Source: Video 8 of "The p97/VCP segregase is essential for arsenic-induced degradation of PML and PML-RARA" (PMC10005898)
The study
The authors work with cultured human cells and ask which proteins take part in the response of the PML protein, a component of discrete nuclear structures called PML nuclear bodies, to arsenic. They test the ATPase p97/VCP and several of its cofactors, using an inhibitor, siRNA, blotting and live imaging.

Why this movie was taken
It is one of a set comparing siRNA treatments. The cells are U2OS lacking endogenous PML and expressing YFP-tagged PML isoform V. They were transfected with siRNA against UFD1, a p97 cofactor, and 2 days later given 1 μM arsenic and filmed. Other movies in the set use non-targeting siRNA or siRNA to other targets. Green is YFP-PML, which marks PML bodies; no other marker is shown. Single panel, widefield fluorescence, 37°C; 5 z-planes 2 µm apart, deconvolved and shown as a maximum intensity projection. One frame every 15 min for 9.75 h. Scale bar 5 µm.

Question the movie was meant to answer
How do the number, size and brightness of YFP-PML bodies behave over time in arsenic-treated cells given UFD1 siRNA?

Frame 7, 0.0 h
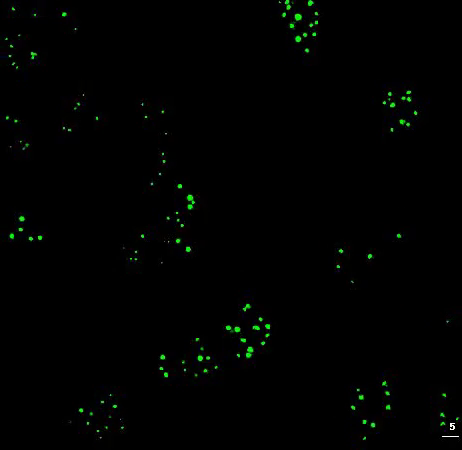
PML protein assembles into nuclear bodies, each a shell of PML surrounding client proteins and held together partly by SUMO attached to PML and by SUMO-binding motifs. These U2OS cells have only YFP-PML V, so every spot reports that one isoform. From other work, PML V exchanges very slowly at bodies (PMC2854101), yet it is the isoform most readily degraded after arsenic (PMC3889398): arsenic binds PML and raises its SUMOylation, the ubiquitin ligase RNF4 reads the SUMO chains and adds ubiquitin, and proteasomes then degrade PML. p97 is an ATPase that unfolds ubiquitinated proteins and pulls them out of assemblies, and UFD1, usually paired with NPL4, helps it grip them. Cells depleted of UFD1 therefore test whether dismantling the bodies needs this adaptor.

In this frame, PML is concentrated in compact, separate bodies, clustered in groups that mark otherwise invisible nuclei. Well-filled nuclei hold about ten to fifteen bodies, from barely resolved dots to rounded ones up to about 2 µm across, and a few touch as doublets. Other cells carry only a few faint dots, probably reflecting uneven YFP-PML expression. Little PML shows between bodies, though display contrast could hide a dilute nucleoplasmic pool. This is not an untreated baseline: six frames precede it, so at 15 min per frame arsenic has probably acted for about 1.5 h, and body number barely changed over that time. Labelled times count from here and run somewhat fast.

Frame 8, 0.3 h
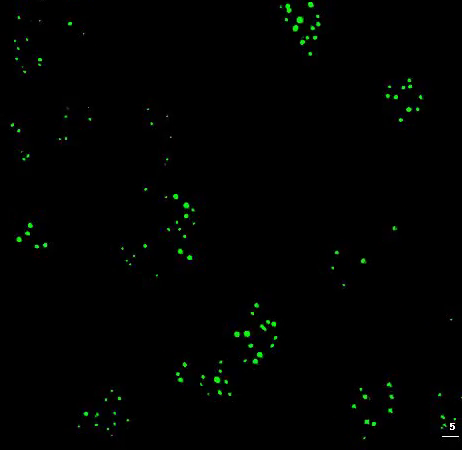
The PML bodies are still intact 15 minutes later, with no sign of net PML loss. In the well-filled nuclei, most bodies can be matched one to one by their arrangement, and their number and brightness are about the same. Whole groups have moved by different amounts, some by several micrometres, so the cells or their nuclei are moving while the bodies largely keep their places inside.

Within nuclei, the bodies make only small adjustments. In one, a touching pair has separated into two distinct bodies, while another pair stays in contact, so touching does not necessarily lead to fusion. A few bodies look rounder, perhaps as PML rearranges, but changes in orientation or focus could do the same. In the dim cells some dots cannot be matched, and loss cannot be told from focus.

From other work, arsenic-induced SUMOylation of PML should already be under way, but it would be invisible here. Persistence over a single step says little about the need for UFD1.

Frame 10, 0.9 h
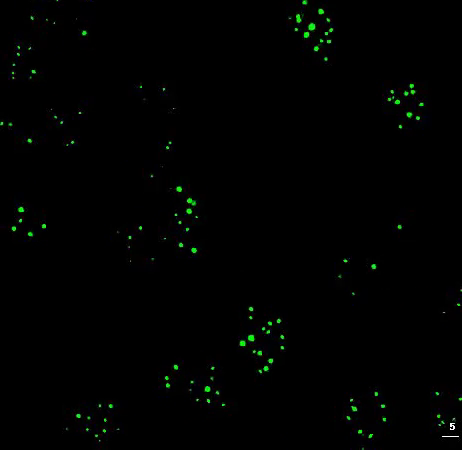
PML bodies remain intact through this interval, with no consistent loss of body number or brightness, so dismantling is not yet detectable. The bodies are instead rearranging locally. In the central well-filled nucleus, a touching pair resolves into two bodies. A neighbouring single body first elongates, then appears as a larger body with a small one beside it. PML may be budding off or splitting, but two abutting bodies moving apart, or stacked bodies turning into view in the projection, would look the same. In the column-shaped group, the opposite occurs: a small body comes to touch a larger one without merging.

The central nucleus also turns slightly, carrying most of its bodies together, as expected if surrounding chromatin confines them. A few dots in sparse nuclei dim, but focus could explain this. Arsenic-driven SUMOylation and ubiquitination may already be under way, yet YFP reports only where PML is, and persistence cannot be credited to UFD1 depletion without the control.

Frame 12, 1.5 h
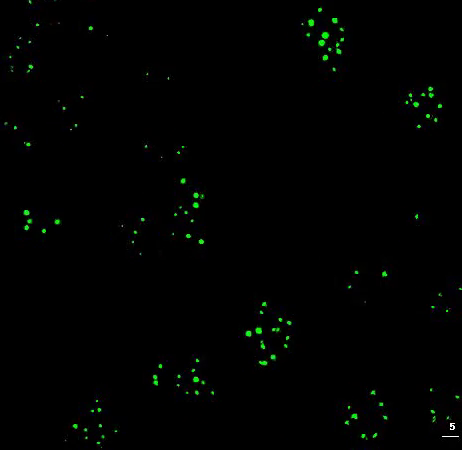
PML bodies remain intact at 1.5 h with no field-wide loss of number or brightness, so removal of PML is still not detectable. Instead, some bodies are drawing together. In the nucleus at the top, an adjoining pair is still two-lobed at 1.2 h but has become one slightly elongated body by 1.5 h, as expected if PML assemblies fuse, although overlap in the projection is possible. That nucleus's two largest bodies also touch at 1.2 h, yet they are apart again by 1.5 h. In the central nucleus, two bodies at the lower edge join into one elongated object that has not rounded up, so they may be only docked.

The central nucleus keeps turning, but a small body there swings further around its larger neighbour than the nucleus turns and comes into contact with it, suggesting local mobility. Contact is reversible: in the column-shaped group, the small body has detached again and dimmed.

One larger body in the right-hand nucleus looks smaller, but focus could explain it. From other work, arsenic-driven SUMOylation can promote clustering; here, ordinary encounters would look the same, and UFD1's role remains open.

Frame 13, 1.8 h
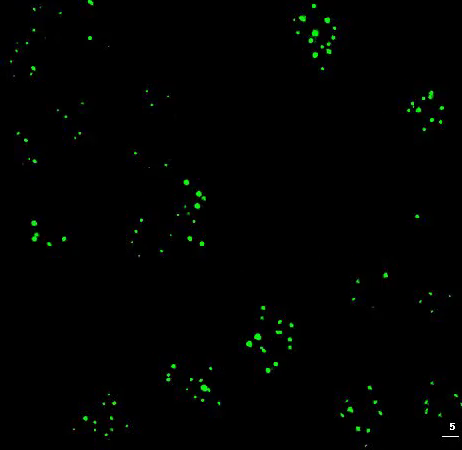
PML bodies are still not being lost at 1.8 h; instead, they continue to merge or dock. In the central nucleus, the elongated body at the lower edge has become one compact, rounded body, so the earlier docking has probably ended in fusion, with PML rearranging into a single assembly within about 15 minutes. One partner hidden behind the other in the projection could look the same. The other bodies there can all be matched, and a small adjacent pair now forms a short bar that has not rounded up.

Contacts also form elsewhere: in the nucleus below and to the left, a small body now abuts the largest one, and close pairs in the right-hand nucleus and in the five-body group have come together. In the column-shaped group, the small body that had dimmed is bright again and beside its larger neighbour, so its dimming was probably focus, not PML loss.

Fusion lowers body number without destroying PML, so a falling count alone would not show degradation.

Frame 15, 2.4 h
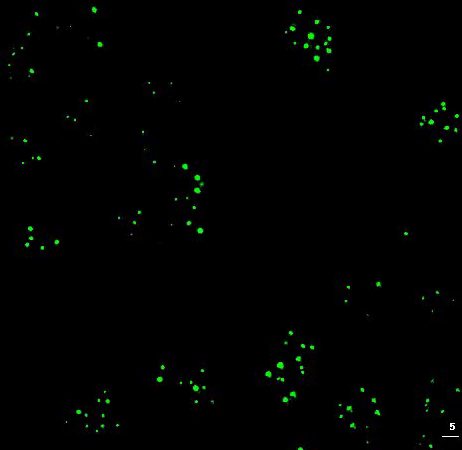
PML bodies remain abundant at 2.4 h, and consolidation is still clearer than loss. In the central nucleus, the short bar has become a compact, rounded body by 2.1 h and stays that way, so that docking probably ended in fusion. In the nucleus below and to the left, two small touching bodies become one larger body, also persisting. Other contacts behave differently: the five-body group's close pair separates again, and the central nucleus's small pair stays adjacent but distinct. Reaching fusion therefore probably needs more than contact, perhaps PML exchange or remodelling at the interface.

The top nucleus keeps all of its roughly fourteen bodies, arguing against general dismantling. The nucleus around the large body shows fewer small ones, but some that vanished at 2.1 h return, as do dots in a sparse cell, which points to focus. In the lower-right nucleus, one of two neighbouring bodies is now faint; partial merging, focus or PML loss could explain this. UFD1's role still needs the control comparison.

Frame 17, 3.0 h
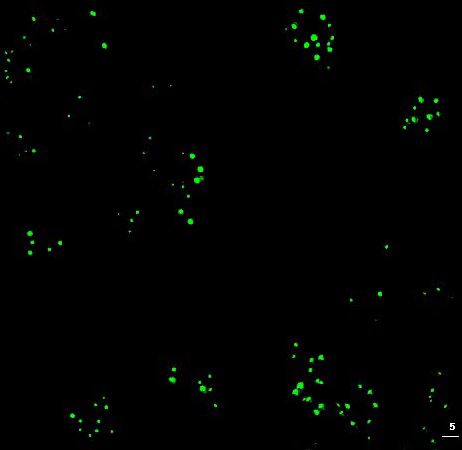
PML bodies still outlast arsenic at 3.0 h in the well-filled nuclei, and the clearest drop in number comes from joining. In the right-hand nucleus, a touching pair becomes one body by 2.7 h and remains so, probably fused, while the others there persist. The top nucleus keeps all fourteen or so bodies. In the lower-right nucleus, a body that was faint at 2.4 h is bright again, so its dimming was probably focus, not PML loss.

The central nucleus moves toward that neighbour and its body pattern narrows, bringing its two largest bodies into contact. Nuclear turning or deformation, or overlap in the projection, could do this without active attraction. A small pair there looks single at 2.7 h but double again at 3.0 h, so one merged-looking frame does not establish fusion.

Small bodies disappear beside the large body in the nucleus to the left, and one dot fades in a sparse cell. Local PML loss is possible, but focus remains a competing explanation.

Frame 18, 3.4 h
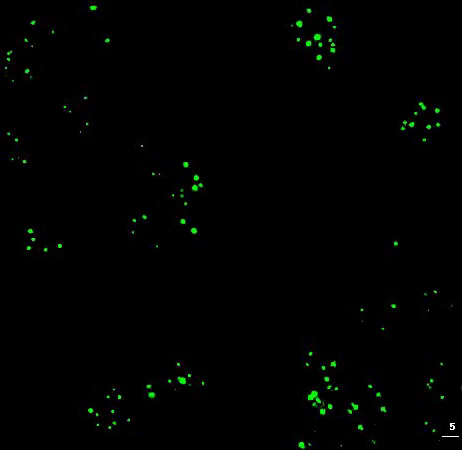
PML bodies still persist at 3.4 h, and this interval is mostly about contacts loosening. In the central nucleus, the small touching pair has separated clearly, so its single appearance at 2.7 h was overlap or docking, while the two largest bodies stay pressed together, lobed rather than rounded into one. The column-shaped group's small body has detached from its large neighbour again. In the right-hand nucleus one body now resolves into two; if this is the pair I called probably fused, that was only docking.

The nucleus around the large body has turned by roughly 45°, carrying its small bodies with it, and an extra faint dot is visible, so the disappearances there at 3.0 h were probably focus. The top nucleus keeps all fourteen.

The lower-right nucleus offers the best candidate for loss: one body lacks a clear counterpart, though merging or focus could explain it. Without the control, persistence cannot be attributed to UFD1 depletion.

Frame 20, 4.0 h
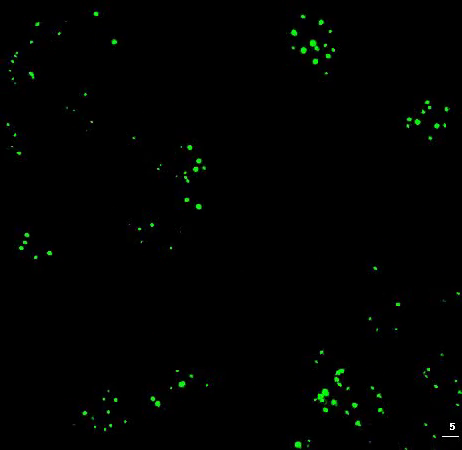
PML bodies are still being retained at 4.0 h, and bringing bodies together does not readily turn them into one. In the central nucleus, the two largest remain lobed against each other through this interval. Farther up that cluster, two bodies that were apart at 3.4 h approach and now form an elongated bar, leading into a short chain; they look docked rather than fused, and overlap is possible.

The column-shaped group moves by roughly 5 to 6 µm and shortens by about a tenth, drawing its small bodies into a line. Nuclear deformation or tilt could pack bodies this way without attraction between them.

The right-hand nucleus keeps ten bodies, its former pair now clearly separate, which strengthens the docking interpretation. The top nucleus lacks only one faint peripheral dot, and a small body beside the large one on the left dims and recovers, so focus still explains such flicker. In the isolated pair farther left, the larger body has shrunk toward its neighbour's size; PML exchange, partial loss or focus are all possible.

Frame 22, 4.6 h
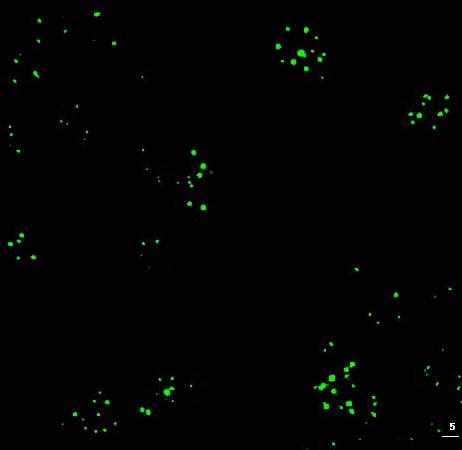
PML bodies are still being kept at 4.6 h, and their contacts prove loose. In the central nucleus, the two largest bodies stay pressed together at 4.3 h but are clearly apart by 4.6 h, and the elongated bar resolves into two bodies. Both were therefore docked or overlapping, with no lasting mixing of PML. In the top nucleus, by contrast, a small body comes up against the largest one and remains as a knob on its side, perhaps an early fusion. That nucleus still has about thirteen bodies and the right-hand one ten.

Possible PML loss shows mainly in sparse cells. An isolated body near the top left shrinks over the interval, and a string of about seven dots at the left becomes three or four, two of them rather brighter, so some probably joined or left focus. The large body at the bottom edge moved out of view and was not degraded. Slow local dismantling is possible, but general clearance is not evident, and UFD1's contribution remains open.

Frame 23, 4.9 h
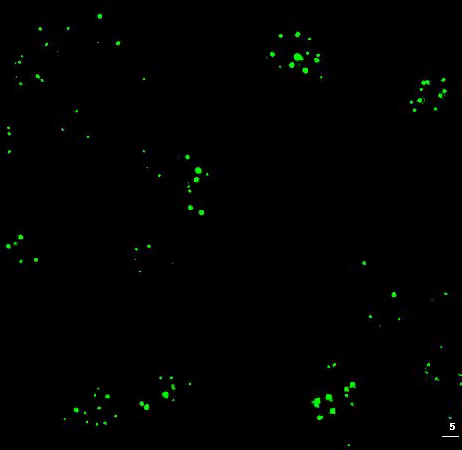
PML bodies are still retained in nearly every nucleus that can be followed at 4.9 h. The right-hand nucleus keeps its ten and the top nucleus about twelve, with the small knob now less distinct on its largest body.

The striking change is the disappearance of the lower-right nucleus, the one the central nucleus had drawn alongside. It still held about six clear bodies at 4.6 h, including two bright ones and a string of three, and all of them vanish within one 15-minute step. The central nucleus itself shifts about 6 µm but keeps its main bodies. Rapid PML degradation could remove them, but the all-at-once loss of one nucleus, with little dimming beforehand, fits that cell moving out of view or out of focus better. Rounding or detachment of that cell is a guess.

In the central nucleus, two joined bodies and a small neighbour now form one lobed mass, docked or beginning to fuse. Elsewhere contacts loosen: the large body at lower left separates from its small partner, and an elongated body in a sparse cell resolves into two.

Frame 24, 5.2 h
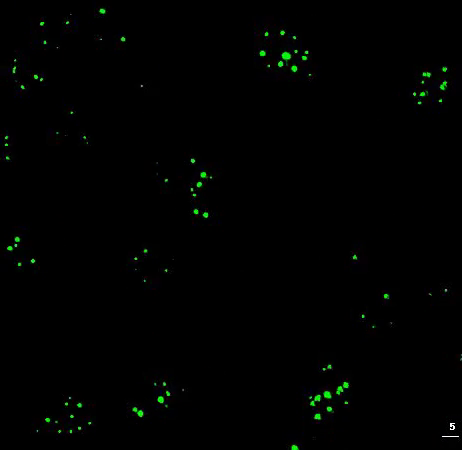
PML bodies are still being retained at 5.2 h, and nuclear movement explains more of this interval than dismantling does. The lower-left nucleus travels about 8 µm in 15 minutes yet carries all eleven or so bodies with their arrangement intact, as expected if chromatin holds them in place. The top nucleus keeps its twelve main bodies and the right-hand nucleus about ten.

In the central nucleus, the lobed mass has resolved into about three bodies, so its parts were docked or overlapping rather than fused. The top nucleus's largest body, by contrast, has lost its knob and become a smoother oval, probably completing that fusion, though the small body could be hidden behind it.

A sparse group of about four bodies at the lower right disappears in one step. Abrupt PML loss is possible, but movement out of view or focus fits better, given how far other nuclei shift. A large body now reappears at the bottom edge, consistent with the earlier one having moved out of view.

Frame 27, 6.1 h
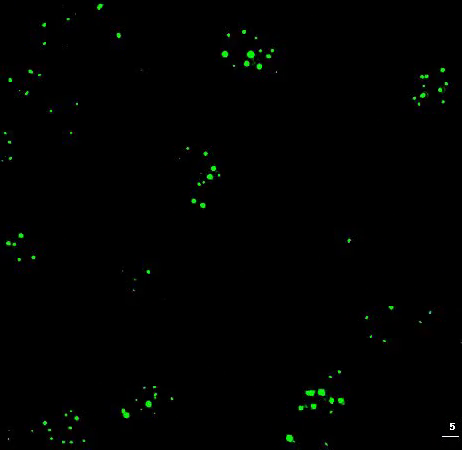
PML bodies are still retained through 6.1 h in most well-filled nuclei. The top nucleus travels roughly 10 µm yet keeps all twelve bodies in the same arrangement. The right-hand nucleus keeps ten, the lower-left about eleven and the five-body group its five. The top nucleus's largest body alternates between oval and round but does not release its former knob for good, which favours fusion, although a hidden partner remains possible.

The central nucleus, now lying toward the lower right, turns and regroups its bodies, opening one chain while two others form a bar. It resolves about ten, down from about twelve at 5.2 h, but its bodies cover nearly as much area, so joining or overlap explains this better than PML loss. In the column-shaped group, two large bodies touch at 5.8 h and part by 6.1 h, another reversible docking.

Sparse cells differ: several of their faint dots are gone, and a short string at the left becomes a single body. Slow PML loss could begin with small bodies, but merging or focus also fits, especially as faint dots appear around the large body at lower left. Whether UFD1 depletion causes this retention still needs the control.

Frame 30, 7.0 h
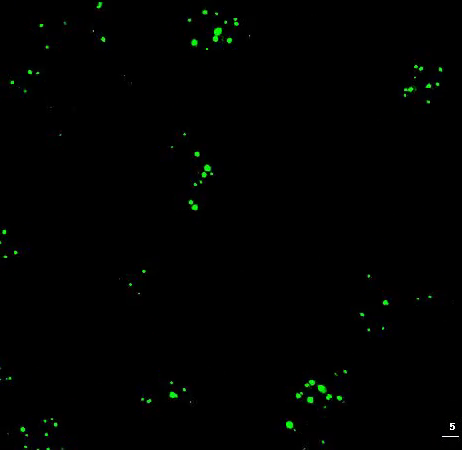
PML bodies are still being retained at 7.0 h in the best-filled nuclei. The top nucleus moves about 12 µm yet keeps its twelve. In the formerly central nucleus at lower right, the bar opens into two bodies, another docking without lasting fusion.

In the column-shaped group, the two bodies at its lower end come together by 6.4 h and remain in contact or nearly so, but one stays smaller and the other larger. PML could be passing between them, as in coarsening of condensates, though tilt or focus could mimic it.

The right-hand nucleus still shows ten bodies, but one small body between its upper pair and its largest body dims by about a third while its neighbours stay bright. That is hard to explain by the whole nucleus leaving focus and makes it a good candidate for gradual PML loss. In a sparse cell at the upper left, three dots fade progressively until only one is clear; degradation or slow drift out of focus could explain this. Beside the large lower body, several small ones disappear together at 7.0 h as that nucleus jumps, favouring focus or merging. Groups at the left and bottom edges are moving out of view, so lower field counts do not by themselves mean dismantling.

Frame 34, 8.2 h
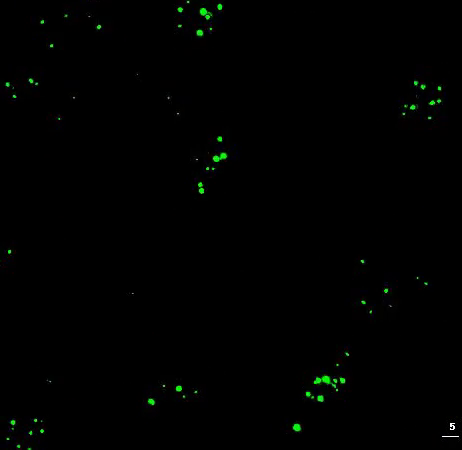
PML bodies are still retained at 8.2 h where nuclei stay in view. In the isolated pair left of the lower large body, two separate bodies touch by 7.3 h, form an elongated bar by 7.6 h and look like one compact body by 8.2 h. PML may be mixing slowly after docking, but this same pair pressed together around 6 h and came apart again, so overlap or docking could give the same outline.

Elsewhere contact stays reversible: in the formerly central nucleus at lower right, a small body seemingly absorbed by its larger neighbour reappears beside it. The lower end of the column-shaped group still holds two touching bodies, the smaller not consumed, which weakens my coarsening idea.

The clearest PML loss is in the right-hand nucleus, where the small body that was already dimming fades step by step to a trace while nine neighbours stay bright. Local dismantling fits this better than defocus of the nucleus, though a single body drifting out of the imaged planes is possible. The top nucleus is partly leaving view. Other candidates are also small bodies: two sparse groups at the left and lower left fade almost completely, by degradation or defocus, but the fading upper-left cell shows a second dot again, favouring focus there.

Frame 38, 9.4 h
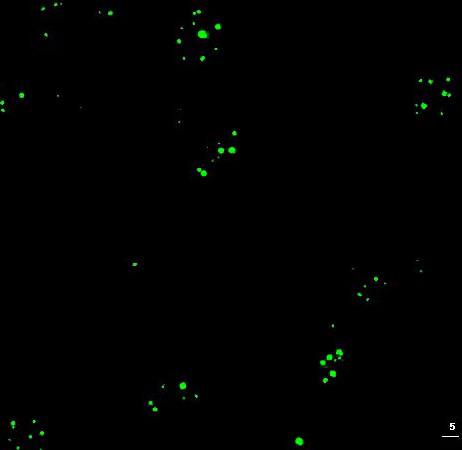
PML bodies remain after more than nine hours of arsenic in the nuclei that stay in view, and contact still does not reliably end in fusion. The isolated pair at lower left, which looked like one compact body at 8.2 h, lengthens by 8.5 h and is plainly two bodies by 9.4 h, so it was docking or overlap. In the column-shaped group the two largest bodies also part, while the unequal pair at its lower end stays in contact without equalizing.

The top nucleus, now fully back in view, offers a better candidate: its largest body touches a neighbour from 8.5 to 9.1 h and becomes one oval by 9.4 h, though one frame cannot prove mixing. The formerly central nucleus at lower right reorganizes abruptly by 9.1 h, probably turning or deforming, and keeps its big bodies, with some small ones hidden or lost. The right-hand nucleus keeps nine bodies; the small one that had been fading is gone from 8.5 h and does not return, as expected if its PML was dismantled.

Gradual loss of small bodies is therefore likely, while large ones last. Linking this retention to UFD1 requires the non-targeting control.

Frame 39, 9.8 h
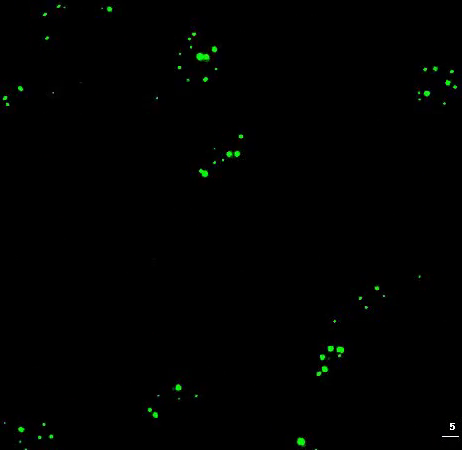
PML bodies are still present at this frame, about nine and a half hours after filming began in arsenic, and their contacts remain reversible. The top nucleus's oval body opens into two broad lobes, so the candidate fusion from 9.4 h was probably docking or overlap. That nucleus shifts about 6 µm yet keeps its surrounding pattern, with about eleven bodies resolved. The right-hand nucleus keeps nine as a touching pair parts, and the formerly central nucleus at lower right keeps its five large bodies. In the column-shaped group, the unequal pair presses closer without rounding up, perhaps because PML in these bodies exchanges or relaxes slowly.

Change is clearest among small bodies: two faint dots vanish from the sparse group at lower right, and a lone body left of centre nearly disappears. Defocus is the simplest reading for the lone body, because it was not visible in the frames just before 9.4 h and so appeared only briefly.

Overall, large bodies persist, with attrition of small ones. That fits impaired p97-dependent extraction. The companion movie with non-targeting siRNA and arsenic loses far more, ending with about a fifth of its bodies against somewhat under half here, which supports a contribution of UFD1.

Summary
PML assembles into nuclear bodies through SUMO-dependent contacts. From other work, arsenic increases PML SUMOylation, RNF4 and related ligases then ubiquitinate it, and p97 extracts it for proteasomes (PMC12002637), with UFD1-NPL4 as a main p97 adaptor for ubiquitinated proteins (PMC10950897). Only YFP-PML is visible here, so those steps are inferred.

The times below are labels that count from the seventh frame of filming, so 0.0 h is about 1.5 h into arsenic and 9.8 h about 9.5 h. Through about 2 h, bodies persist with little net change while neighbours touch, part and sometimes join. From 2 to 6 h, whole nuclei move and turn, carrying their bodies in largely preserved patterns, and many apparent fusions reopen. The lower-right nucleus disappears abruptly at 4.9 h, probably by leaving view or focus. From 6 to 9.8 h, small bodies thin out while large ones remain. Visible bodies across the field fall by roughly half. The central nucleus, which drifts to the lower right, drops from about sixteen to eight and the column-shaped group from about twelve to eight, whereas the right-hand nucleus goes from ten to nine.

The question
Body number falls slowly and unevenly: compare 0.0, 4.0 and 9.8 h. From the first to the last frames of filming, the count falls about 54% and the total area of bodies about 37%, partly because nuclei leave view. In nuclei that can be followed, body area falls only about 10 to 35%. Size shifts toward fewer, larger bodies: the number of large ones is unchanged, and they stay bright. Display saturation prevents judging total PML. General clearance does not occur.

The companion movies give the comparison. With non-targeting siRNA and arsenic, count falls 78% and area 80%, and large bodies are lost too; without arsenic, count is stable, so bleaching is not the cause. p97 siRNA preserves more (count down 43%, area 20%), NPL4 siRNA resembles UFD1 (51% and 45%), and UBXN6 siRNA does not protect (85% and 87%). UFD1 depletion therefore appears to slow PML loss without blocking it. Confidence is moderate: this is one field per condition, starting body size differs, and knockdown is not shown.

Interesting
First, PML bodies often dock without merging. The central nucleus's two largest part by 4.6 h, and the top nucleus's oval reopens at 9.8 h. A few joinings do last, such as the top nucleus's pair that became single at 1.5 h. PML V exchanges very slowly at bodies in other cells (PMC2854101), which could prevent mixing. I am fairly confident contact is reversible, less so that it is physical rather than overlap. Faster, finely sectioned imaging plus FRAP, with and without arsenic, would test this.

Second, small bodies are lost while large ones persist. The clearest case is a small body in the right-hand nucleus that fades gradually and is gone by 8.5 h while its neighbours stay bright. Coarsening, fusion or dismantling of small bodies could produce the general trend. Confidence is good for the trend and low for the cause. Total YFP per nucleus in full z-stacks would separate loss from redistribution, and photoactivated PML would reveal transfer.

Third, bodies keep their arrangement when nuclei move 8 to 10 µm, as at 5.2 and 6.1 h, suggesting confinement, probably by chromatin. Confidence in the pattern is high. Co-imaging labelled chromatin, then perturbing its compaction, would test the cause.

